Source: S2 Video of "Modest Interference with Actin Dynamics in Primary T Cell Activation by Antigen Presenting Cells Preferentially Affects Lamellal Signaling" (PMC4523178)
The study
The authors use low doses of drugs that act on actin, and blockade of costimulation, to ask how actin relates to the distribution and activity of signaling proteins in primary mouse T cells activated by antigen-presenting cells (APCs).

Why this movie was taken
It is a representative example of the drug-treated condition for one signaling protein. An in vitro primed 5C.C7 TCR transgenic CD4+ T cell, retrovirally transduced to express the adaptor protein SLP-76-GFP, is filmed with CH27 B cell lymphoma APCs loaded with 10 µM MCC agonist peptide, in 40 nM Jasplakinolide (binds and stabilises F-actin), at 37°C. The caption describes DIC on top and, below, a top-down maximum projection of 3D GFP fluorescence in rainbow false colour (blue low, red high). The frames seen when preparing this note show only greyscale DIC, so the fluorescence panel may be absent from this copy. Frames are 20 s apart; 15 frames, about 5 min. No clock or scale bar is visible in the frames seen.

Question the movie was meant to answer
How do the T cell and its SLP-76-GFP distribution behave over time in the presence of APCs and the drug?

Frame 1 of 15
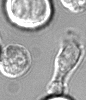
A T cell recognises its antigen by pressing onto an antigen-presenting cell, and here a 5C.C7 CD4+ T cell can meet CH27 B cells displaying MCC peptide on MHC class II. In such couples, TCR engagement normally activates Lck and ZAP-70, phosphorylated LAT recruits SLP-76 through Gads, and SLP-76 links the receptor to PLCγ1, calcium entry and, through Vav and Nck, actin assembly. Actin then spreads the T cell over its partner and helps carry signaling proteins to the interface centre. Jasplakinolide stabilises filaments and slows their turnover, so the experiment asks whether SLP-76 still gathers there when actin dynamics are impaired.

At this moment the elongated cell is strongly polarised, and it is probably the T cell. Its broad body carries a thin, faint veil at one end, probably a lamellipodium, and narrows at the other into a stalk with a knobbed tip, resembling a uropod, that reaches a large, rounded neighbour, probably a CH27 cell. The low drug dose has therefore not abolished cell asymmetry. Whether the stalk is a trailing tail or an attachment is unclear, and no flattened, wide synapse is evident. The other cells are rounded. SLP-76-GFP is not shown, so signaling cannot be judged.

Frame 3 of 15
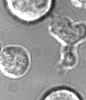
The T cell is crawling, and its stalk now reads as a trailing uropod rather than a stable attachment. Over 40 s the knobbed rear pulls away from the large neighbour and follows the advancing body, leaving open medium between the two cells. Probably actomyosin contraction at the back drew it off, while actin polymerisation drove the front. Filament turnover therefore remains sufficient for locomotion in 40 nM Jasplakinolide.

The front first broadens, then appears to fork into two lobes, joined to the uropod by a tight neck. One lobe nears the other large, rounded cell, with a small projection at or close to its surface; the other extends away from it. Competing protrusions are common in T cells that are changing direction, so the drug need not be the cause. The first lobe may be probing a CH27 cell, but no flattened interface has formed, and nothing here shows that TCR signaling has begun.

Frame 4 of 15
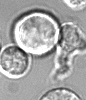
The T cell now has a broad contact with the large rounded cell, probably a CH27 APC, where 20 s ago it had at most a small projection at its surface. The APC made the approach: if it is the same cell, it moved about four-fifths of its own diameter while other neighbours barely shifted, which argues against a stage jump. Rounded B cells do not crawl that fast, so the movement was probably passive. The T cell did not advance to meet it. Its body shifted about a fifth of an APC diameter in the same direction, and the lobe that had probed the APC no longer projects. This fits a drifting APC running into the T cell better than the T cell reeling it in, although pulling through LFA-1-ICAM-1 adhesion cannot be excluded. The APC also comes up against the small granular cell on its other side, which may have stopped it.

The T cell's side lies flush against the APC, an early candidate synapse, although the APC's dark optical rim obscures the exact membrane boundary. The T cell has not yet turned its whole body to this partner: its uropod is longer and bent, roughly at right angles to the line joining the cells, and a second lobe still points away. With no SLP-76-GFP panel, contact cannot be equated with TCR signaling.

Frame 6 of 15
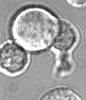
The T cell has committed to this APC and is building a tight cell couple. It first withdraws the competing lobe that pointed away, within about 20 s, then spreads over the following 20 s, its body lengthening into a cap that curves along the APC surface. The interface is wider, and the APC's bright rim is lost where they meet, consistent with closely apposed, slightly overlapping membranes. This strengthens the candidate synapse.

Adhesion through LFA-1 and TCR-driven Rac and Arp2/3 actin assembly probably push the edge outward, while protrusion elsewhere collapses. Since spreading needs new filaments, 40 nM Jasplakinolide has evidently left enough actin assembly for it, though without a control its speed cannot be judged.

The uropod persists, only modestly shorter and thicker, and leaves the body sideways rather than opposite the interface, so repolarisation is incomplete. Whether SLP-76 is gathering at the interface remains unseen.

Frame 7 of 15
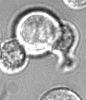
The T cell flattens further onto its APC and starts to draw in its rear. Its body thins into a crescent along the APC, while the uropod becomes shorter and narrower, though its dark knob remains. This is consistent with cortex and cytoplasm being redistributed toward the interface as spreading continues, with actomyosin probably retracting the tail.

The APC also shifts slightly toward the T cell, whose outer margin hardly moves, so the gap-free contact is probably being tightened by adhesion and pulling. Passive settling of the APC into the T cell could look the same, and part of the thinning may reflect the T cell overlapping the APC out of the focal plane.

The uropod still leaves from one end of the crescent, so the cell is not yet aligned on the synapse. Retraction under 40 nM Jasplakinolide shows that stabilised filaments have not locked the cell's shape; it does not reveal whether SLP-76 has reached the interface.

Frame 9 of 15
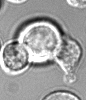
The T cell and APC now behave as one mechanical unit. After 20 s of near stillness, both move in the same direction while neighbouring cells shift little, and the contact holds, as expected if LFA-1-ICAM-1 adhesion resists load. Motion toward the T cell's uropod argues against front-led crawling; passive drift or rolling of the APC is more likely. The APC, already touching the small, granular cell on its other side, begins to overlap it. That cell is about the size of a T cell, but its identity is unknown.

The T cell body changes from a crescent to a fuller wedge tapering into the uropod, perhaps by cortical relaxation. A focus change, which reverses the contrast of its margin and tail knob, could account for part of this. Tail retraction has slowed, and a rounded knob still projects from the flank, although it now points somewhat more away from the APC because the body has begun to swing around it. The interface is no wider, so the couple is stable but incompletely repolarised; its SLP-76 distribution remains unknown.

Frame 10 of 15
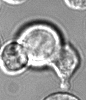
The couple holds together while the T cell's body shifts about the APC and its uropod narrows. Both cells again move in the uropod's direction by more than their neighbours. The T cell's contact edge farther from the uropod recedes along the APC while the nearer edge advances, and the tail swings slightly the same way. This fits the pair pivoting as one unit, although sliding of the T cell along the APC cannot be excluded. Mobile adhesion would allow either.

The APC's bright rim fades along more of the interface, suggesting closer apposition or greater overlap in depth, not necessarily new spreading. The T cell body becomes more angular and tapers to a thin neck with a smaller knob, probably because actomyosin is squeezing the rear, though defocus may exaggerate this. The uropod has not been resorbed and now nears another cell without clear contact. The drug-treated cell therefore still reshapes, but remains incompletely aligned on the interface.

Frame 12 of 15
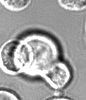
The T cell stays coupled to its APC and becomes more compact as its contact moves around the APC toward the uropod. The far contact edge withdraws while the near edge advances by nearly as much, so the interface shifts about 15 degrees around the APC with little net loss of width over these 40 s. The couple may be rolling as a unit, or the T cell may be sliding over the APC; cortical contraction probably makes the body rounder, although tilting could make it look smaller.

The uropod's neck shortens mainly because the body advances faster than the knob, which now lies beside the lower cell, perhaps touching it. This is not clear tail resorption. The swing also leaves the tail pointing more away from the APC than at first contact, though still well off the interface axis, so alignment improves without visible relocation of the tail.

The APC moves in the same direction, faster in the second 20 s, and overlaps the nearly stationary granular cell, so one probably rides over the other. Several neighbours also drift and another cell appears to be settling nearby, strengthening passive movement over migration. The couple survives this disturbance in Jasplakinolide, but that shows adhesion, not SLP-76 recruitment.

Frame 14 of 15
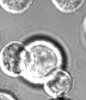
The T cell rounds up but keeps hold of its APC, about 200 s after first broad contact. Its tapering wedge becomes nearly circular, mostly within the first 20 s, and by the second a cleft appears where its lower flank had run smoothly into the APC. The interface is not clearly wider, so this is not new spreading; cortical actomyosin tension probably now outweighs edge protrusion. Compression between APC and lower cell, or tilting, could contribute. A distinct arc completes the T cell's outline, but it lies well inside the APC's own outline. It therefore shows the two cells overlapping in depth, not a gap opening between them.

The APC moves away from the granular cell, shrinking their overlap, and the T cell body travels with it until it abuts the lower cell. Neighbours share only part of the faster second step, so some relative movement is real. The uropod is reduced to a dark stub against that cell, though the advancing body may hide its tip. The stub lies closer to the side opposite the APC than the earlier sideways tail did, so the cell looks nearer to alignment, probably because its body swung around the APC and covered the tail. Jasplakinolide has not prevented rounding or sustained coupling; SLP-76 remains unseen.

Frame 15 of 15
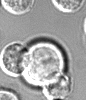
The T cell loses its round outline within 20 s but stays on its APC, so the rounded shape was brief and not a settled contracted state. Its body is now lumpy, with a small bulge at the flank beside the APC. The APC has advanced toward it while the T cell's outer flank has hardly moved, so the T cell is probably being squeezed against the lower cell and partly overlapped by its partner. Cortical remodelling could add to the irregular shape.

The sharp T cell margin seen through the APC gives way to a blurred overlap, which fits tilting, refocusing or closer apposition but does not demonstrate synapse spreading. The uropod stub can no longer be resolved; it may be resorbed, hidden or beyond the field, whose edge the T cell's far end has reached.

Overall, in 40 nM Jasplakinolide this cell crawled, spread, reshaped and held its APC for about 220 s. Its contact moved roughly 45 degrees around the APC, bringing the tail closer to the side opposite the interface, but full alignment was never clear. Without a control or the GFP panel, neither a drug effect nor SLP-76 distribution can be judged.

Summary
A T cell crawls behind an actin-rich front, then turns its actin and adhesion machinery toward an APC it recognises. TCR signaling, with SLP-76 as a scaffold, normally sustains that switch. Here the probable T cell crawled from 0 to 40 s, pulling its uropod away from one neighbour and forking into two lobes. At 60 s it had broad contact with the large, probable CH27 cell, which had made the approach, moving about four-fifths of its own diameter. By 100 s the competing lobe was gone and the body had spread into a cap along the APC. The contact was then widest; by 180 s it was about a fifth narrower and afterwards changed little. From about 160 s the couple shifted together, probably partly by passive drift, and over the whole contact the interface moved some 45 degrees around the APC. The T cell became compact, was nearly round at 240-260 s, and was lumpy but still attached at 280 s. Its uropod, roughly at right angles to the interface axis at first contact, was still visible at 240 s and by then pointed more away from the APC. Crawling, spreading and retraction show that 40 nM Jasplakinolide did not freeze its actin.

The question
The movie answers this partly. For cell behaviour, it shows that a drug-treated T cell can polarise and crawl (frames 1-3), meet an APC (frame 4), spread on it (frame 6) and hold on for about 220 s (frames 4-15), while its contact narrows modestly (frames 6-10) and its uropod persists (to at least frame 13). For SLP-76-GFP it gives no answer, because the fluorescence panel is absent from every frame; DIC contact is not evidence of recruitment or signaling. One cell without an untreated control cannot show whether Jasplakinolide caused the narrowing or slow alignment. In companion movies of couples at the same dose (PLCδPH-, Vav1- and PKCθ-GFP), the T cells are rounded, not tailed, when they couple, so the long tail is not a general result of the drug. Overlap of cells, drift and the field edge in the later frames further limit any reading of the interface.

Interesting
1. The uropod outlasts first contact by about 180 s (frames 4-13) and aligns only gradually, largely as the body swings around the APC. In other T cells TCR signaling acts through Rac to dephosphorylate ERM proteins, and cells stimulated beforehand lack a uropod (PMC2928276), so persistence could mean weak signaling, slow filament turnover, or simply a long tail at the start. Its persistence is fairly certain, the cause is not. Uropod lifetime could be compared across Jasplakinolide doses and without peptide, with ERM and myosin II reporters.

2. The contact narrows by about a fifth after its early spread, while adhesion holds (frames 6-10), then stays near that width. Protrusion may fade or contraction take over while LFA-1 bonds persist. Confidence is moderate, because tilting or overlap in depth could mimic it. Three-dimensional membrane and F-actin imaging, with ICAM-1 blockade, would separate these.

3. The APC travels about four-fifths of its diameter within 20 s (frames 3-4) and the T cell body shifts the same way, as if bumped, before the APC comes up against a granular cell. The uropod knob later returns beside the cell it left (frames 1, 12). Drift explains both more simply than thin tethers, which would be expected to draw the partners toward each other, but confidence is low. Membrane dyes, tracking of inert beads for flow, and laser cutting of any tether would test this.

